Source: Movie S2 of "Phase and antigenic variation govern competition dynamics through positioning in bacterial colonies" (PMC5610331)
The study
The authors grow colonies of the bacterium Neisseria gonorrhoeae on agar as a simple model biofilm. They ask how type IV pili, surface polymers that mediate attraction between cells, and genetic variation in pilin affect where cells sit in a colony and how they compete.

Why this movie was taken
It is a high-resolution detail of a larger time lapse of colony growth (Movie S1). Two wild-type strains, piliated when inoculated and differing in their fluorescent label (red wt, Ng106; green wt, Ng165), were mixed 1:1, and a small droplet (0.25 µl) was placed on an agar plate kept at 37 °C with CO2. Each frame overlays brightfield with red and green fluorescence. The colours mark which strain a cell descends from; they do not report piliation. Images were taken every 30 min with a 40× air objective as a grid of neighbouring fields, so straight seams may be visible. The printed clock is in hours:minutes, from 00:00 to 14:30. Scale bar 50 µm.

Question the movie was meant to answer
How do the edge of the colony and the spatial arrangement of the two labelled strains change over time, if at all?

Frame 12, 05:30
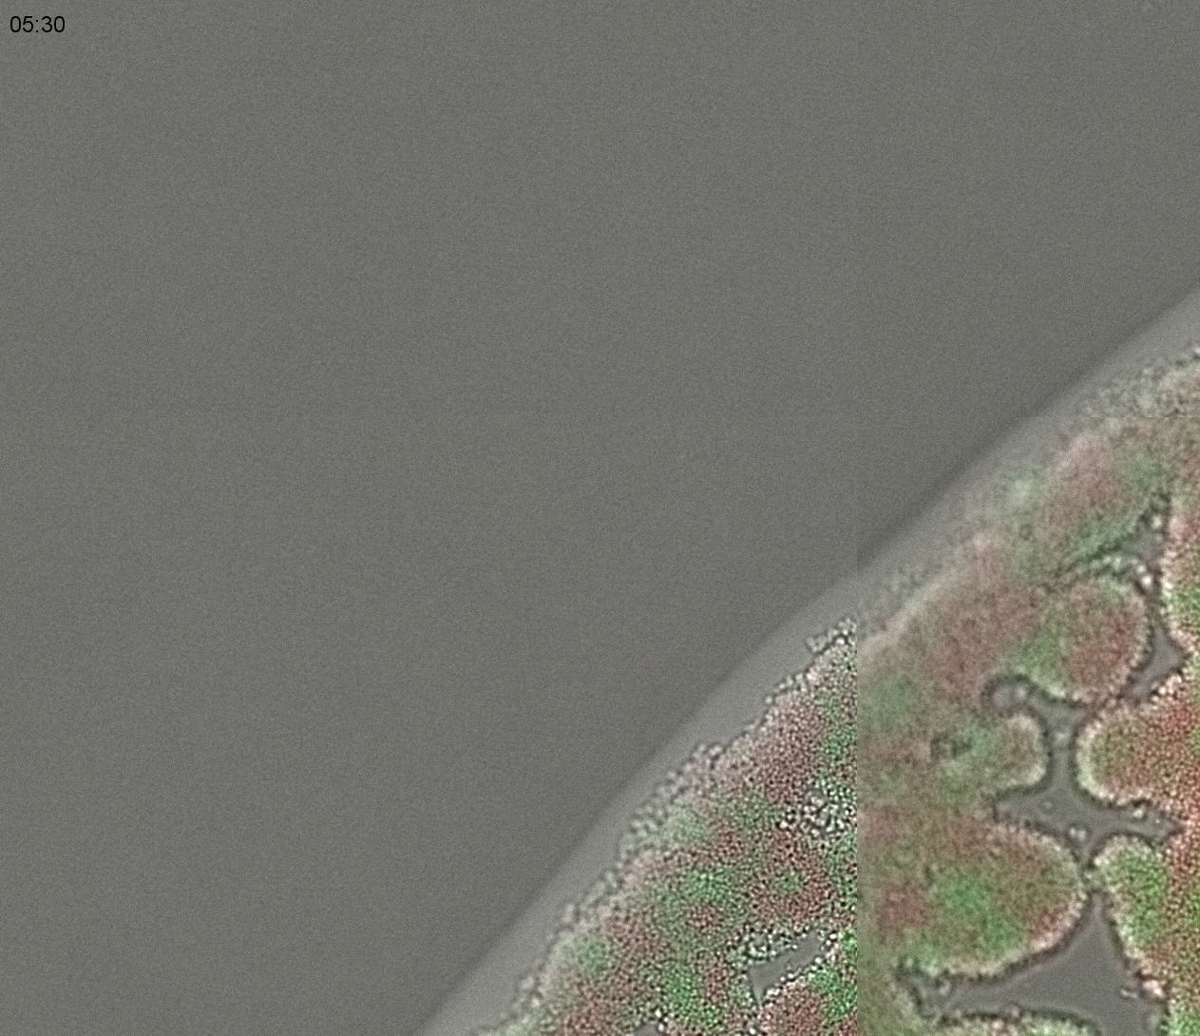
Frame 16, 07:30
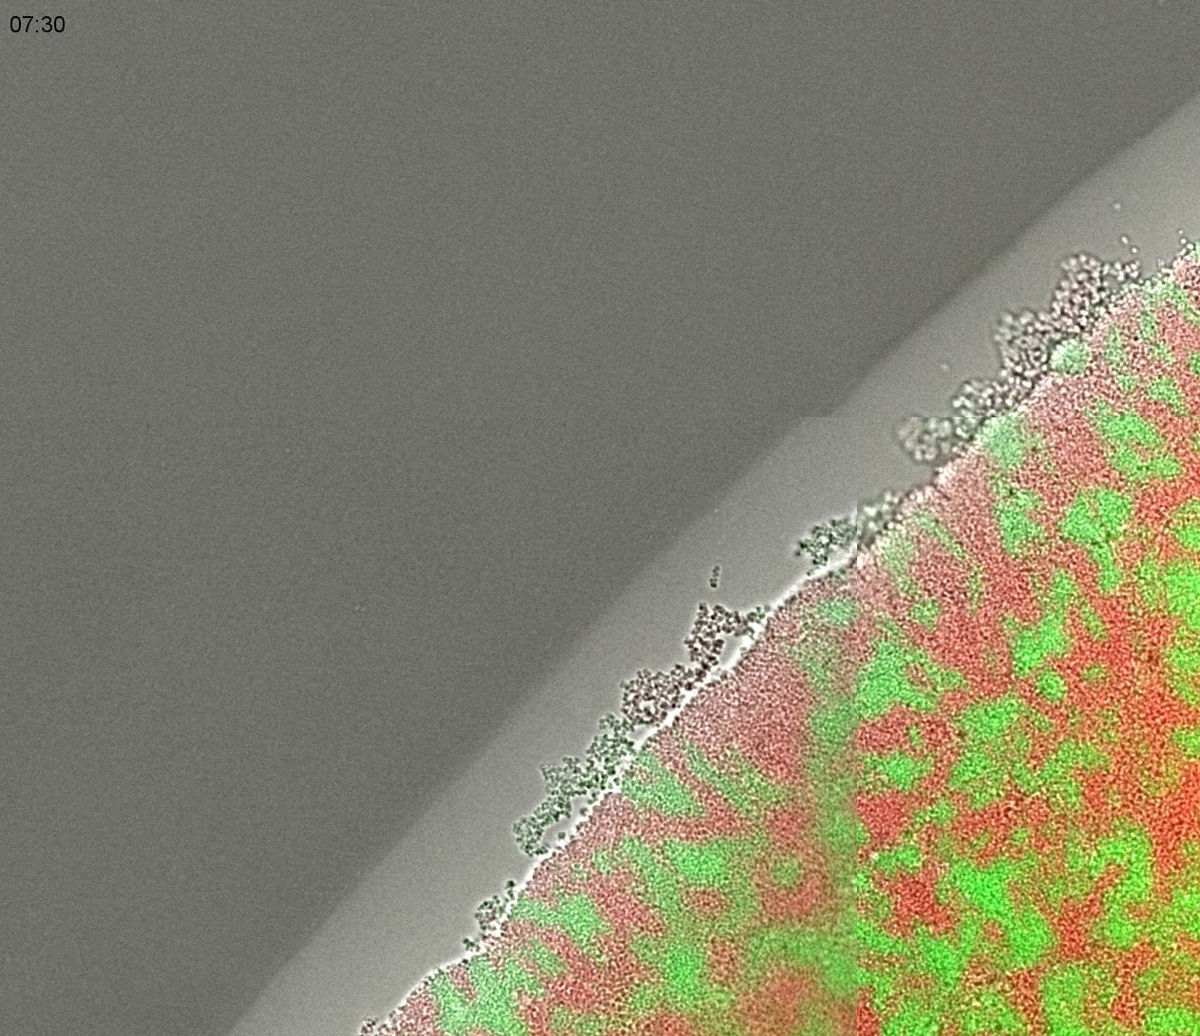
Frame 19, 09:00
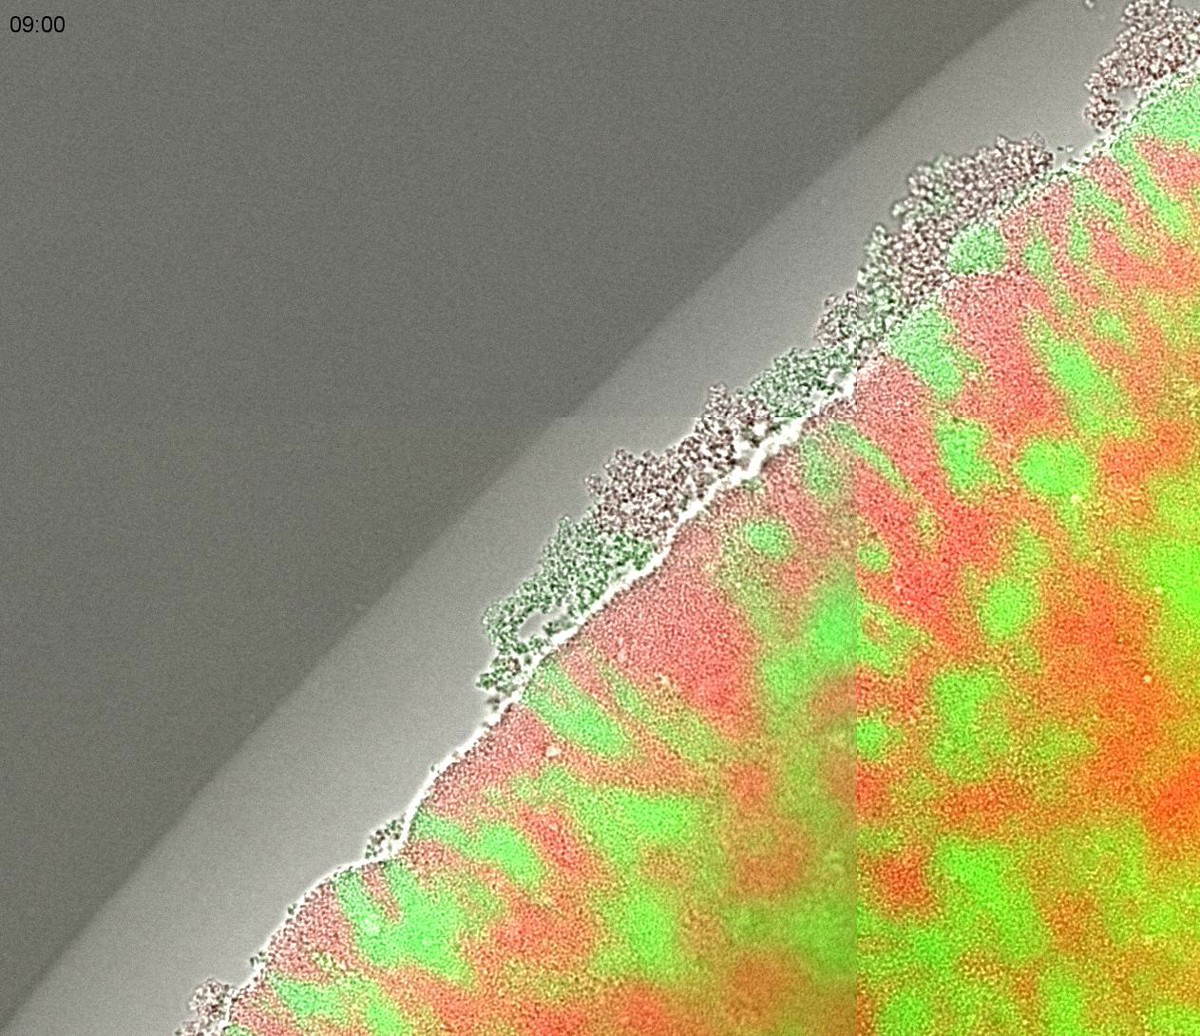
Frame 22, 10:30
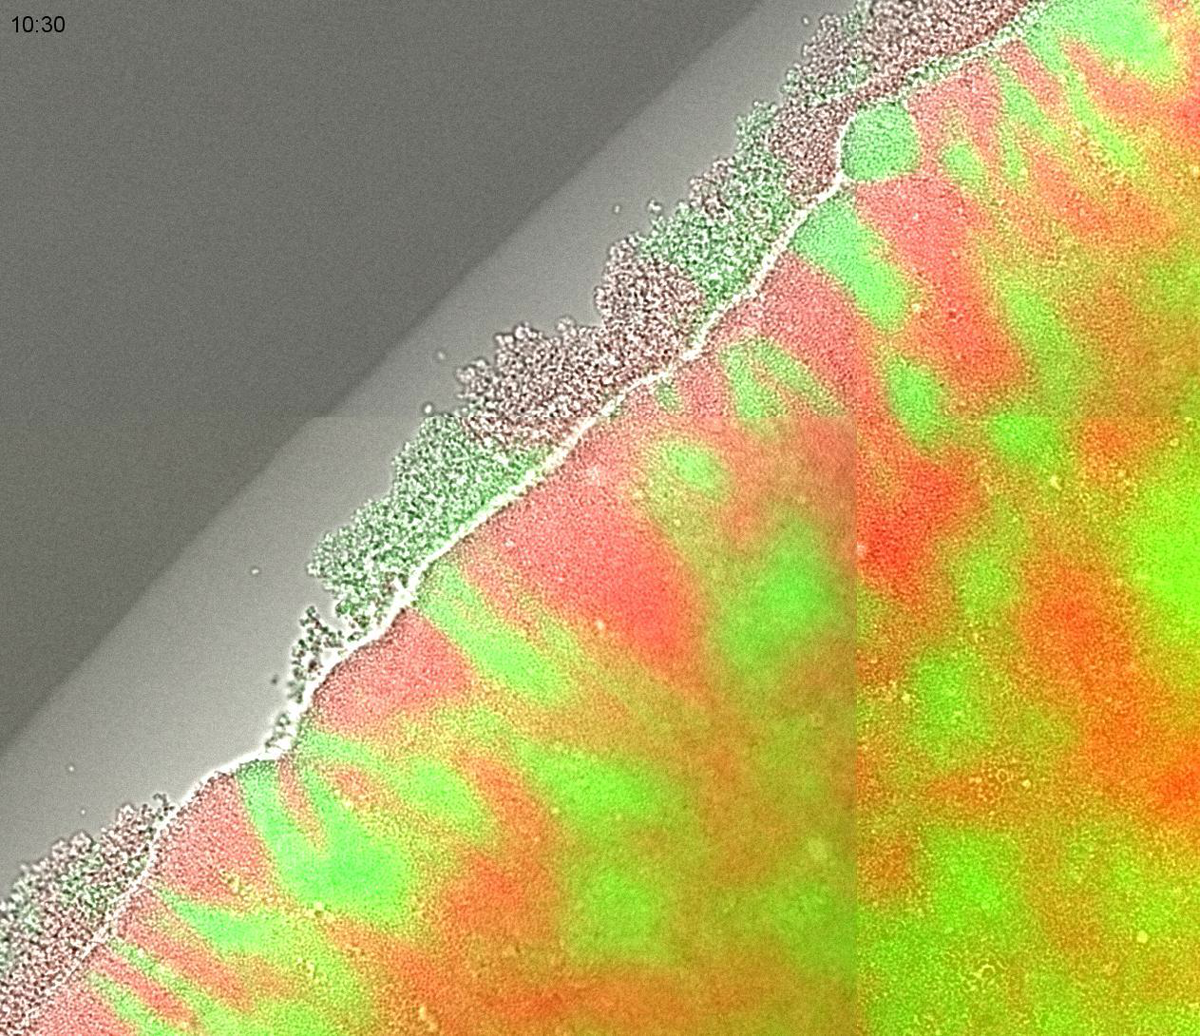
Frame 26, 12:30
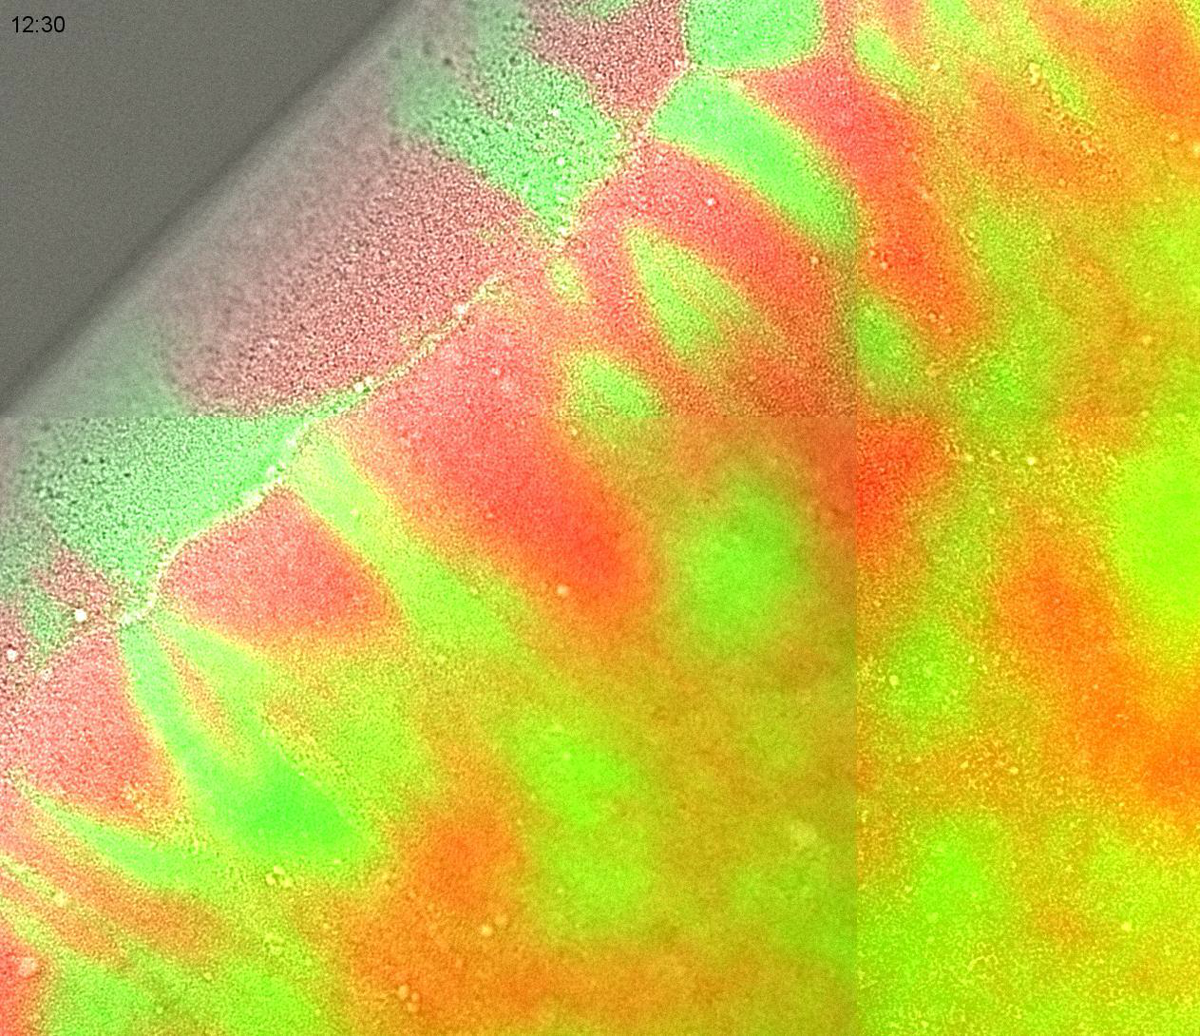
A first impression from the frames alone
A compact Ng165 domain enlarges and bulges through the dense front without being stretched into a sector. Frames: a small Ng165 spot at the boundary from about 07:00 stays round while patches beside it are drawn into radial streaks. It projects slightly ahead of the smooth front, grows several-fold in area by 11:00, and becomes angular at 11:30-12:00 as it leaves view. It stays sharply bounded against both fringe and body. Established from other gonococcal work: differences in pilus bonding make cells sort into separate phases. Inference: this could be a clone with altered cohesion (a third mechanical phase besides body and fringe), a thicker bead held by stronger self-attraction, or an ordinary patch that happened to sit on the boundary. The labels cannot tell these apart.

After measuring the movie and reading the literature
One compact patch swells at the colony edge
In a two-colour gonorrhoea colony, one of seven green patches touching the edge of the dense mass grew about equally in all directions and bulged outward while the others became spokes or lost the edge; whether this reflects where it started or how its cells stick together is not tested.

When a droplet of red and green gonococci grows on agar, its dense mass develops coloured spokes at the rim and a loose, mostly non-piliated fringe forms outside. One green patch does not become a spoke. No measurement here reports pili, sequence, force or height, and there is no second colony, so what follows establishes the shape and not its cause.

The patch is real. It appears by 6:30 on the dense margin and grows from about 8 to 26 µm across between 7:00 and 11:30. Over three hours it expands 2.7-fold outward and 2.6-fold along the front, while two distant spokes hardly move apart. Its bulge ahead of the front grows from 4.7 to 9.6 µm, or 3.3 to 6.6 µm against its more advanced shoulder. It is one of seven green patches touching the front at 8:00, and the only one that is no longer than wide; of four still tracked at 11:00 it is again the only one. The neighbouring spoke also doubled in width, so widening alone is not special.

The simplest cause is position: a small clone wholly inside the growing rim can enlarge in both directions. But of four small patches at the front, only this one stayed compact. The nearest began nearly as compact and still stretched. That weakens the positional account, which I now put at 45%.

The main alternative, about 35%, is a clone with altered pilus attraction. In earlier work on expanding gonococcal colonies, clones that lost pili formed blebs at the front and clones with reduced pili were expelled, and pilin variants segregate in microcolonies. The smoothing outline and growing bulge suit this. The texture is near that of the dense body and far from the fringe, which argues against simple pilus loss.

Movie S1, the same colony at low resolution, shows two compact red boundary patches in one chosen arc. A whole-margin count finds at most 14 of 53 green and 4 of 24 red compact patches at 13:30. This speaks against a green-strain peculiarity, but merged streaks inflate the counts and the original patch could not be found there.

The paper shows the patch in its 11.5 h panel without comment and discusses only sectors and outgrowth. Its recombination-deficient control shows mainly streaks, in one field at four times. The decisive test is to count compact patches in several wild-type and pilin-locked colonies, and type picked cells for pilin and attraction.

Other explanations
(1) Dense clone with altered pilus-mediated attraction, poorly bonded to the red body: about 35%. For: convex front and rear, smoothing outline, growing bulge, red pinched off beside it, and a similar small neighbour that stretched. Against: n = 1, no pilus or sequence readout; compact patches of both colours in S1 would need several such variants.
(2) Thicker self-cohesive bead trapped at the rim: about 13%. For: pale dome-like look at frames 14-17. Against: the neighbouring green dome also looked pale and became a sector; no height data; pallor is confounded with focus.
(3) Non-piliated clone like the fringe: about 5%. Against: texture far below the fringe and position behind the bright boundary.
(4) Stitching, focus or cropping artefact: about 2%. It persists for at least 10 frames away from the seam; only its birth and final outline are affected.

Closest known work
PMC4625442 (opened by keyword passages) is nearest: in expanding gonococcal colonies, non-piliated clones at the front stay there and tend to form blebs, clones with fewer pili than their neighbours are expelled and encase the colony, and a clone of unchanged piliation forms a sector. Same: clone shape at a gonococcal front differs with attraction. Different and left as new: only a measured example of a dense clone of unknown phenotype that stays a compact, bulging patch between dense body and fringe.
PMC11813099 (opened by keyword passages): engineered pilin variants segregate from wild type in mixed microcolonies. Same: variants sort. Different: liquid, known variants.
PMC5610331: the source paper (opened).
PMC5493792 and PMC11416667: seen in listings only, not opened.

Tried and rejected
My claim that neighbouring patches all reached inward from the start: rejected by a check. Single colour threshold: merged the domain with the rim and nearby green from frame 20, replaced by ray outlines. Landmark peaks jump in some frames; only the far and adjacent sectors were used. The a check segmentation misses some narrow or merged patches and its red patches are mostly one connected matrix, so the red counts there are not used. Locating Movie S2 in S1 failed three times. The S1 whole-margin count is an upper limit only. Fluorescence was not used as height because frames are display-scaled. Literature searches returned no title or opening describing a lens-shaped clone at a gonococcal front.

